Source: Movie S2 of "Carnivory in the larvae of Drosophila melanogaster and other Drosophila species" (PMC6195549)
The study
The author offers Drosophila larvae and adults foods of animal origin (meat, shellfish, egg), plant foods, or yeast-based media, alone or combined, and records feeding, egg laying and development.

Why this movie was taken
It belongs to the combined-food tests, in which a piece of animal food (0.8 g in the described tests) covers only part of a yeast medium, so that the animals can choose freely between the two. Here the animal food is chicken, on what the legend calls live yeast medium. The flies are Drosophila melanogaster; the study's stock is a wild-type strain collected in Beijing, raised at 25 °C. The movie is ordinary colour video through a stereo microscope with a compact camera on the eyepiece; there is no fluorescent marker or stain. Adult flies may also be in view. The file opens with a text title card and was edited by the author. Age of the culture, playback speed, time between frames and scale are not stated.

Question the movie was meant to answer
How do the larvae behave towards chicken when yeast medium is also available, and where do they gather?

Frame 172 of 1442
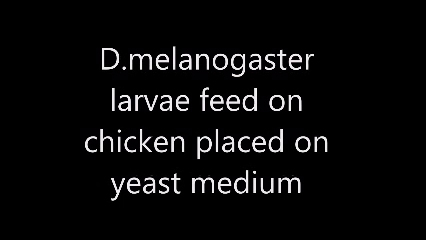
The system is a group of Drosophila melanogaster larvae given two foods at once, a piece of chicken lying on live yeast medium. A larva is built to eat: from earlier work, paired mouth hooks rake and shred soft food, pharyngeal muscles pump the slurry into the gut, and the posterior spiracles reach air while the head is buried. Smell organs and taste organs on the head steer crawling and feeding. Larvae must gain most of their adult mass before pupariation, and amino acids drive that growth through the fat body, TOR and insulin signalling. Yeast is the usual source of protein, along with B vitamins and sterols; chicken muscle also offers protein and some cholesterol, but in a tougher tissue that larvae, secreted enzymes or microbes would probably have to soften.

Because the chicken covers only part of the medium, each larva can stay on yeast or move to meat, so the movie probes where they gather and whether they work their mouthparts there. Gathering alone could reflect moisture, shelter or microbes growing on the meat.

No animal is visible yet: the title card says larvae feed on chicken, which is the author's conclusion, so their state and distribution remain unknown.

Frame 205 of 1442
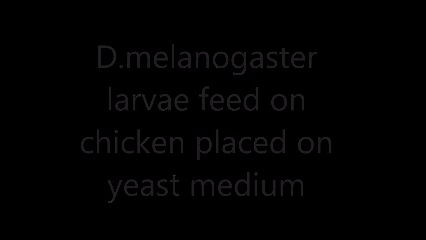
The larvae, the chicken and the yeast medium are still out of view: only the title card fades out over this interval, so nothing yet shows how the animals feed or where they gather. The fade is an edit, and it carries no information about the larvae or how long they have had access to the meat.

When the culture appears, the useful evidence will be what the larvae do with their heads. Feeding larvae would hold their heads against or inside the meat and repeatedly extend and retract the mouth hooks, whereas larvae merely crossing it would send waves of contraction along the body and move on. Even clear mouth-hook work would not separate eating muscle tissue from grazing yeast or bacteria on its surface, and a preference can be judged only if the exposed yeast medium is also in view.

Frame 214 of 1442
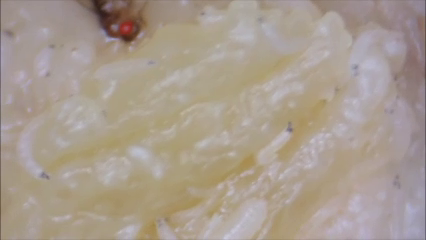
The larvae are now in view and already occupy the chicken: at least a dozen pale bodies, small and large, lie on a ridged, fibrous mass that is probably the muscle, several of them along its grooves or massed at its margin. They arrived before this footage, so the frame shows occupancy, not recruitment. Grooves between fibre bundles probably hold moist, softened tissue and microbes, and they would let a larva brace its body while it works its head in.

The dark marks at the body ends are sclerotized mouthparts or paired posterior spiracles; some larvae show only one marked end, so which end is buried is often unclear. If the marks are spiracles, those larvae are breathing with the head sunk in food.

A dark body with a red spot beside the meat is probably an adult fly's head and eye. Larvae also lie on the paler surroundings, perhaps yeast medium, so preference and actual feeding remain unproven.

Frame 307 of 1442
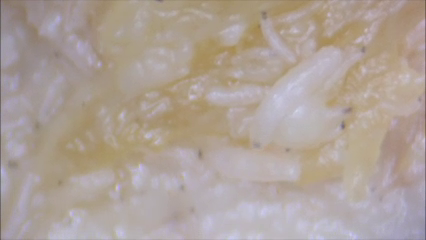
The larvae are sharing feeding sites: as the view travels along the meat to its edge, big and small animals lie packed around one moist hollow in the tissue. The thick pale mass at its centre is probably several late-instar larvae pressed together, with paired dark tips on its outer side. A slender larva beside it also holds a dark, forked tip away from the crowd. A forked tip fits posterior spiracles better than mouth hooks, so its head probably points into the tissue while its tail reaches air.

Relative to one another these larvae stay put, with only small shifts of the tail ends, which suits feeding or resting in place rather than crawling past. In other Drosophila cultures, grouped larvae dig and soften food together, helped by secreted enzymes; the hollow could be their work or a natural gap between fibre bundles. More larvae crowd the paler border, so preference for the meat is still open, and no mouth-hook strokes can be resolved.

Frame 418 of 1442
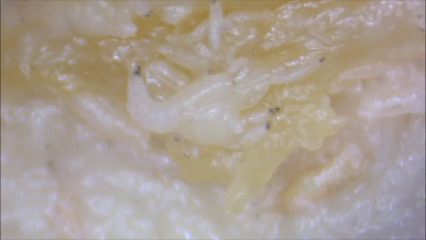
The crowded feeding site is now turning over: two larvae move while most of the group stays put. A large larva in the central mass stretches steadily outward over the meat's edge, then in the last step swings its dark-tipped end sharply back toward the meat, so its body forms a hook. This is probably a head sweep, by which larvae compare taste and smell before choosing a direction. If the dark tip is spiracles, it is instead a tail being repositioned.

Beside it, another larva has slid away along the border, uncovering the tissue it had been lying on. It may have been crawling or been pushed. These moves show that places at the hollow can be given up.

The paired dark tips on the outer side and the slender larva above stay anchored, fitting animals that breathe at the surface with heads buried. My earlier "stay put" therefore holds only for part of the group. Ingestion of muscle still cannot be seen.

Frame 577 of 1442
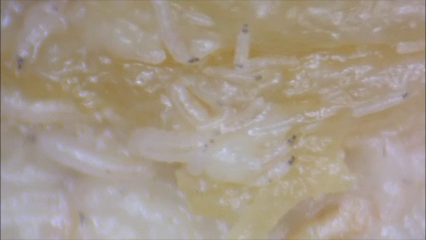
The feeding group keeps trading places around a core of animals that hold on. The large larva that had hooked toward the meat unbends, swings its free end out over the paler border and stretches along it, shortens, then reaches out and shortens a second time, while its other end stays in the mass. Two reaches and withdrawals from a fixed hold support the head-sweep reading: it is probably sampling the border before deciding whether to leave, although neighbours could also be pushing it. During the second reach two small dark marks show near its held end; they would suit its own spiracles, but could be a neighbour's.

A slender larva along the meat's edge slides steadily out of the cluster, opening a gap behind it. If its dark leading tip is spiracles, it is backing out of its burrow.

The paired dark tips close up and part again but keep their place, as tails would if buried heads were working. Dark marks also gather at the upright larva's lower end, but neighbours' tips slide in there, so they do not place its mouth at the food. Swallowing remains unseen.

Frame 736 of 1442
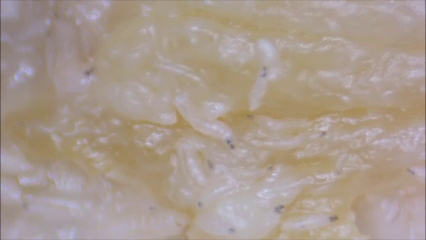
The feeding group is loosening further, and even its anchored core now gives way. The paired dark tips that had held the outer side of the mass part for good: one draws in toward the mass while the other slides outward, leaving a slender larva lying separately beside it. They belong to different animals, so my "core that holds on" was only temporary.

Above the groove, a plump larva slides steadily across it, dark tip leading, then shortens. Late on, the tip resolves into two dots side by side, which suits posterior spiracles, so the animal is probably backing out of the tissue, perhaps to find a fresh spot or air. A larva at the meat's far side reaches toward the groove and snaps back, a probing movement. On the border, a large larva bunches into transverse folds as its body-wall muscles shorten it.

The upright larva bends, shortens and re-extends about its dark end, and its free end stands out blunt and unmarked once neighbouring tips separate from it. Ingestion remains unseen.

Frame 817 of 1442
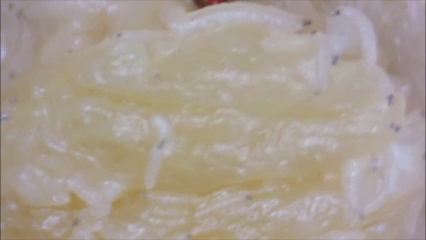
The larvae ring the meat's margin much more densely than its broad upper face. As the view travels to the far edge, large larvae lie draped along it or arch over it, while few bodies show on the intervening muscle. This is newly revealed occupancy, not recruitment. The edge probably offers moist, exposed fibre ends, shelter and contact with the yeast medium, so animals here could be using either food. Isolated dark specks on the upper face may be tails of buried larvae, so the sparse surface does not prove the interior is empty.

At the near edge, a larva tapers to a dark point held against the meat. A taper fits a head with mouthparts, making this a plausible feeding contact, and other dark tips soon converge beside it. The upright larva holds its place.

At the groove, the plump larva shortens and curls its paired dark tip under itself. The tip briefly disappears, then shows again on the other side of a tight bend, at the end of the same body. A tail flexed by the body-wall muscles explains this best, so after probably backing out the animal is shifting its rear end while its front stays hidden in the tissue.

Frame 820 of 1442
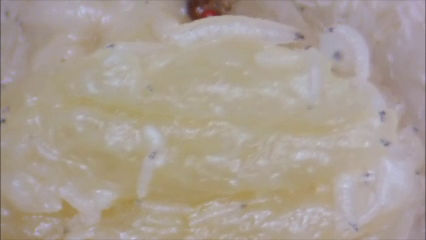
One larva at the far corner of the meat abruptly lifts a body end while its neighbours hold their positions. Its dark tip lay low and elongated against the tissue; within three frames it rises toward the arched larva beside it and becomes a rounded, blurred mark, as if the end had tilted up and now faced us.

If the tip carries mouthparts, the larva has probably broken contact to probe before setting its head down again. If it carries spiracles, the larva is repositioning its tail, perhaps to keep its airway clear. A fainter mark stays near the old spot, so a neighbour's tip may be involved too. Larval body-wall muscles, working against pressurised body fluid, can swing an end this quickly.

The arched larva, the forked tips along the margin and the upright larva merely travel with the view. One lift is not the repeated stroke of feeding, so ingestion remains unproven.

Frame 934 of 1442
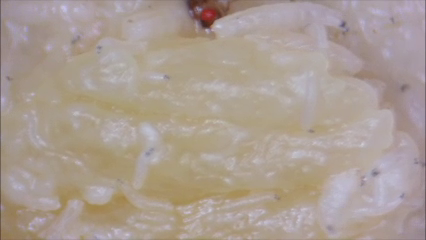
The rim beyond the far corner empties while the corner itself fills. The forked tips along that stretch of edge slip away early, exposing lobed tissue. At the corner, the arched larva drops its arch and draws up the part draped over the edge, a body then lengthens outward along the rim, and a large larva beside the adult slides its dark-tipped end steadily over the same spot, so positions at the rim are short-lived.

On the upper face, a paired dark speck shifts, fades, then comes out at the end of a slender body that stays exposed. This supports my earlier guess that such specks are the ends of buried larvae. The pair suits spiracles, so the animal is probably backing out, perhaps for air.

Near the far corner, a small larva extends its dark-tipped end toward a groove; the tip sinks from view and shows again only at the end. That fits a head seeking softened tissue, though it could be a tail. At the near corner, a loop of larvae closes into a tight cluster while one large member swings its tip out toward the near edge and back. Chewing or swallowing still cannot be seen.

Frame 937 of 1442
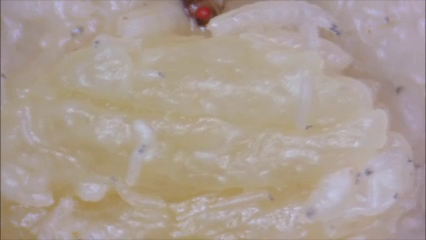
A large larva in the cluster at the near corner quickly swings its dark-tipped end across toward the meat's near edge, while its opposite end stays against its neighbours. The body becomes more slanted without its anchored end shifting, so this looks like an active bend: body-wall muscles probably shorten along one flank against pressurised body fluid. If the tip carries mouthparts, the larva is probably sampling another part of the tissue; if it carries spiracles, it is shifting its tail while its head stays in the cluster. The tip blurs, so this cannot be decided here.

The other dark tips in the cluster hold their places, so the tight grouping persists even though one member moves freely at one end.

The small larva by the groove stops extending: its tip draws back slightly and turns sideways. That fits probing more than steady digging, although a turning tail could look the same. Neither movement shows tissue being taken in.

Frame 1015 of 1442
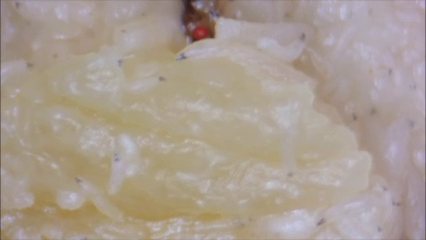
The larvae keep changing posture around the meat without abandoning it. A large larva lying along the far margin stretches its dark-tipped end between the meat and the adult, passing the adult only at the end of the interval. This is probably peristaltic crawling or searching along the moist border.

In the near-corner cluster, the larva that had swung outward reaches the meat's near edge. Its tip seems to settle beside another dark tip, making this a possible shared feeding site.

On the upper face, the small larva's dark tip fades from view, then reappears about a body width further on, within the groove, and stays there as the body lengthens. It has probably stretched down to the groove and taken hold: a head seeking softened tissue would do this, as would a tail feeling for air, and one such reach does not show ingestion.

The upright larva stands against a short, opaque neighbour, its paired dark end overlapping that animal. Many tips and bodies also occupy the surrounding material, leaving preference unresolved.

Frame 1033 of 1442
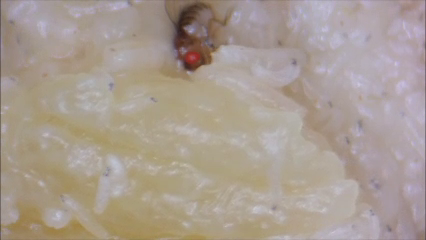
The larva along the far margin breaks off its reach and pulls back. Its dark-tipped end first lifts off the meat's edge and swings up in front of the adult's head, then shortens quickly. The dark marks fade from view as the end rounds off, and it keeps drawing back more slowly until it no longer extends past the adult. Early on, the end is tapered with dark streaks running inward, which suits a head with its mouthparts and internal mouth skeleton, though paired spiracles are not excluded. If it is the head, the larva probably sampled the margin or touched the adult, then retracted by contracting its longitudinal muscles.

The adult, now confirmed by its banded abdomen and leg, holds its place with its head at the margin; no feeding is visible.

The dark tips on the upper face hold position, so those larvae are feeding or resting. Tips in the surrounding material shift and appear or vanish, showing that many animals remain active off the meat.

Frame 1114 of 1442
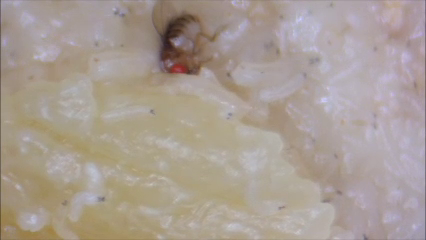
The larvae at the far margin swap places around the adult's head while others work free of the meat. The larva that had recoiled does not leave: it stays draped along the rim and creeps back under the adult's head until it again reaches past it, partly covering the eye. A second large larva, which had been pressed against the adult from the medium side, is the one that slides away, opening a gap beside the head and baring the adult's foreleg. Its near end tapers and finally shows a small dark point, probably mouthparts, so the head may be the last part to leave. Crowding could have prompted its retreat; the adult makes no visible limb movement of its own.

Between the draped larva and the muscle, a paired dark mark surfaces and stays out. Paired marks fit posterior spiracles, so this is probably a larva raising its tail to breathe while its head stays below.

On the upper face, the small larva's whole slender body slides into view along the groove, another larva bends its tip toward the far corner, and the upright larva near the old hollow swings its paired tip through about a right angle. My earlier "feeding or resting" therefore described only a pause. Ingestion is still unseen.

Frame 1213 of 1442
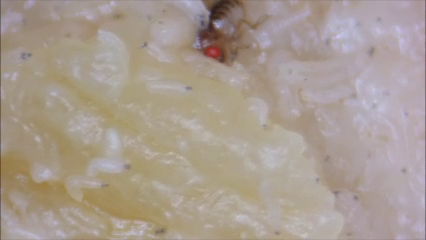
The larvae are working free of the meat's margin, and one vacated space is being refilled. The paired dark mark that had surfaced at the far edge moves outward, and a slender pale body follows until a curved larva lies exposed over the muscle's rim. If the pair is posterior spiracles, this larva is backing out tail first, so it was doing more than raising its tail to breathe, as I suggested. The draped larva beside it shortens toward the adult, which may have helped uncover it.

The gap by the adult's head was brief: another larva slides in between the adult and the retreating pair. On the adult's other side, a long larva bunches into a rounded end late on, and a small dark-tipped larva appears beside it. Near the old hollow, a slender larva extends its dark tip while its bent neighbour holds position.

Crowded larvae are probably displacing one another through shared burrows. Emergence from the tissue edge supports burrowing, but ingestion remains unseen.

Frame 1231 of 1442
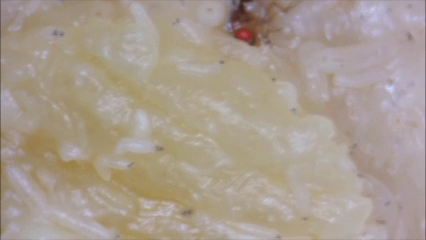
The larvae are still shifting position around the meat, and the curved one at the far margin may have nearly freed its second end. Its dark-tipped end stays resting on the muscle, but late in the interval a small dark point emerges at the rim beside its opposite end and creeps toward the adult. If that point is its mouthparts, the animal has backed out tail first, with its head last, strengthening my earlier reading; it could equally be a neighbour surfacing from the same edge.

On the upper face, a small larva bends its dark tip toward the margin, then holds it there, a brief sweep rather than repeated feeding strokes. On the opposite side of the adult from the curved larva, a slender larva lying along a striated lobe of muscle steadily stretches its blunt end off the rim, while the rounded end of another, facing us, edges toward the adult.

The larva with the bent body near the old hollow holds still. Long larvae coming into view along the near edge were already there, so they show occupancy, not recruitment. Ingestion remains unseen.

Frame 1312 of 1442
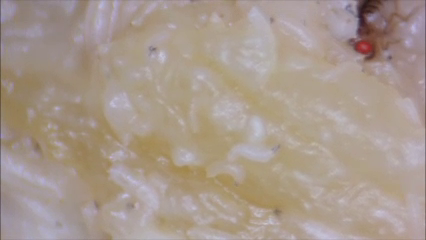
The larvae keep probing rather than settling, and one re-engages the rim it seemed to be leaving. The curved larva at the far margin straightens along the muscle's edge, and its dark tip slips out of view behind the lobed tissue. My "nearly freed" reading now looks too strong: it has probably tucked back into the edge or shifted along it.

On the upper face, the small larva travels dark tip first until it reaches the rim below the adult's head, so its earlier bend toward the margin was followed by crawling. Near the old hollow, two slender neighbours hold straight, then late on bend opposite ways: one tips its forked end up, while the lower arches and points its dark tip down into the groove. If that tip is the head, it may be testing softened tissue.

At the near edge, a long larva shortens into a bend. Long larvae massed beyond the meat show continued occupancy outside it, and ingestion remains unseen.

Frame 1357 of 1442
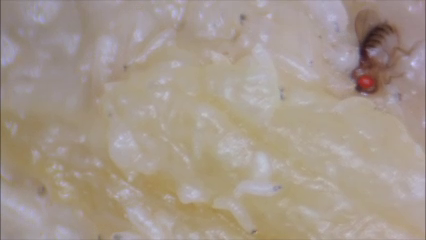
The larvae are alternating between burrowing and surfacing, which fits animals that must keep an air supply while their heads are in food; in soft gels, larvae of this species feed head down with the posterior spiracles at the surface [PMC5584988]. On the upper face, a paired dark mark fades and is lost, probably as a larva's tail sinks into the tissue. On one side of the adult, another paired mark emerges beside the striated lobe of muscle, nearly vanishes, then shows again. The pair suits posterior spiracles, so this larva is probably bobbing up for air with its head below. It is not the curved larva, which lay beyond the adult's other side. Beside the adult's head on that other side, a further paired tip shifts slightly outward, then holds.

Near the old hollow, the lower of the two neighbours opens its arch and stretches dark tip first along the groove, while its other end stays hidden in the tissue. My "testing softened tissue" reading now looks weaker: this could equally be a tail backing out. The upper neighbour merely lowers its forked tip. The adult keeps its head at the margin. No mouth-hook strokes or swallowing can be resolved.

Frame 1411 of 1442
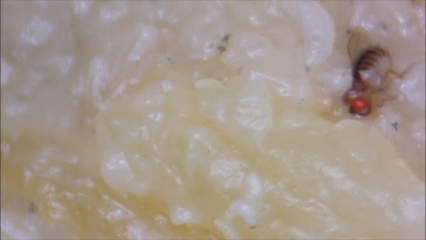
The larvae keep surfacing, sinking and probing, so the paired-mark animals show the burrow-and-breathe cycle again. Beside the striated lobe, the paired mark sharpens as it turns outward, then is lost and stays away: probably a tail that came up for air before the larva sank back. On the other side of the adult's head, the second pair also sharpens but stays out, suiting spiracles held in air above a buried head.

Near the old hollow, the upper larva quickly bends its outstretched dark tip down toward the groove, then holds the arch. Two dots stay visible side by side on the tip until it turns edge-on, so it is more likely a tail than a head: the larva seems to be swinging its rear end about a front end fixed in the tissue, which need not mean probing for food.

Next to the adult, a large larva on the surrounding material swings its dark-tipped end away from the fly, then extends it toward the meat, fast at first. A taper with a streak running inward suggests a head sweep. It stops short of the meat, and ingestion remains unseen.

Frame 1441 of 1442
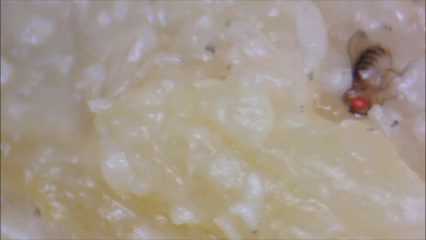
The larvae are still actively visiting the boundary between the two foods as the movie ends. Next to the adult, the large larva straightens its curved body and lowers its dark-tipped end a little further toward the meat, then slows, still short of it. Alongside, a slender larva pushes its paired tip to the rim; the pair suggests spiracles, so this could be a tail shifting rather than a head arriving.

At the adult's head, a blunt pale body presses closer while the paired tip beside it stays out, supporting a larva that breathes there. A second dark mark surfaces on the rim early on and remains, probably from a neighbour. The moist hollow between these animals may hold liquefied food, although larval digestion is only one possible cause.

Near the old hollow, the bent larva tightens its arch while its tip stays at the groove, as a probing head or a braced tail would. The movie supports repeated use of the chicken, but shows neither swallowing nor a measured preference over yeast.

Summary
Larvae grow by turning dietary protein into body mass. They rasp soft food with mouth hooks and, when the head is buried, breathe through posterior spiracles. Here *Drosophila* larvae of mixed sizes had chicken and yeast medium together; playback speed is unknown, so times are frame numbers. Larvae already occupied the meat when the culture appeared (frame 214), so recruitment was not filmed. Around a moist hollow, animals packed together (307), then swung, reached and slid away while others held on (418–577). Even these anchored animals later moved (736). From 817 the view reached the far edge, where larvae draped along the rim. Some left it, others emerged from the tissue or moved in, and one that recoiled from the adult's head crept back under it (934–1213). Marks that are probably spiracles surfaced and sank (820–934, 1312–1411), consistent with heads working below. Larvae were still probing the rim at the end (1441). Muscle-driven bending and crawling were clear, but mouth-hook strokes and swallowing were not resolved. Several tips show two dots side by side and are probably tails, so not every swing of a dark tip is a search for food.

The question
The movie answers this partly. Larvae readily use chicken with other food nearby: they crowd a hollow and grooves (307–577), occupy the near corner and far margin (817–937), and lie on the upper face with ends at or in the tissue (937, 1213, 1441). Emergence from the margin (1114–1213) supports burrowing, and feeding is the likely reason, but ingestion is not seen. Moisture, shelter or microbes on the meat could also attract them. Many larvae occupy the paler surroundings, probably yeast medium (1213, 1312), so gathering is not exclusive to chicken. The moving close-up, without counts or a control, cannot establish preference. In earlier work, well-fed larvae given a housefly carcass and cornmeal gathered at the cornmeal [PMC4585850], so a taste for animal food cannot be assumed. In the same paper's movie of beef on cornmeal, small larvae spread over the whole upper face of the meat, whereas here they concentrate at edges and grooves; meat, medium and larval age may all contribute.

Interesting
1. Larvae share sites but give them up, and a vacated place can be refilled (418–736, 1114–1213). Crowding may limit access while shared digging softens tissue. Larvae in semi-liquid food can dig in synchrony in clusters [PMC7392940]; here neighbours were seen moving at different times. Turnover is clear; cooperation is a guess. Test: track marked larvae at several densities and measure tissue softening and growth.

2. Paired dark tips sink, surface or stay exposed (820–934, 1114, 1312–1411), perhaps because breathing limits how deeply larvae burrow. In gels, poor oxygen supply does reduce diving [PMC5584988]. I am moderately sure, since some tips may be heads. Test: film from the side at higher magnification while varying oxygen and meat thickness.

3. The adult keeps its head at the meat's margin, beside a moist pool at the end, and holds the same bent-leg posture wherever it is fully in view (1033–1441), even after a larva swings across its face (just before 1033) and while others press on its head. Only its head shifts slightly against the body. In the beef movie, some adults change places on the meat. This one could be drinking, but trapped or dead looks more likely, and a carcass would be a third food for the larvae around it. I am sure of the stillness, not the cause. Test: film the proboscis, touch the fly, and dye the meat and the fly separately to see which colour enters larval guts and the adult crop.

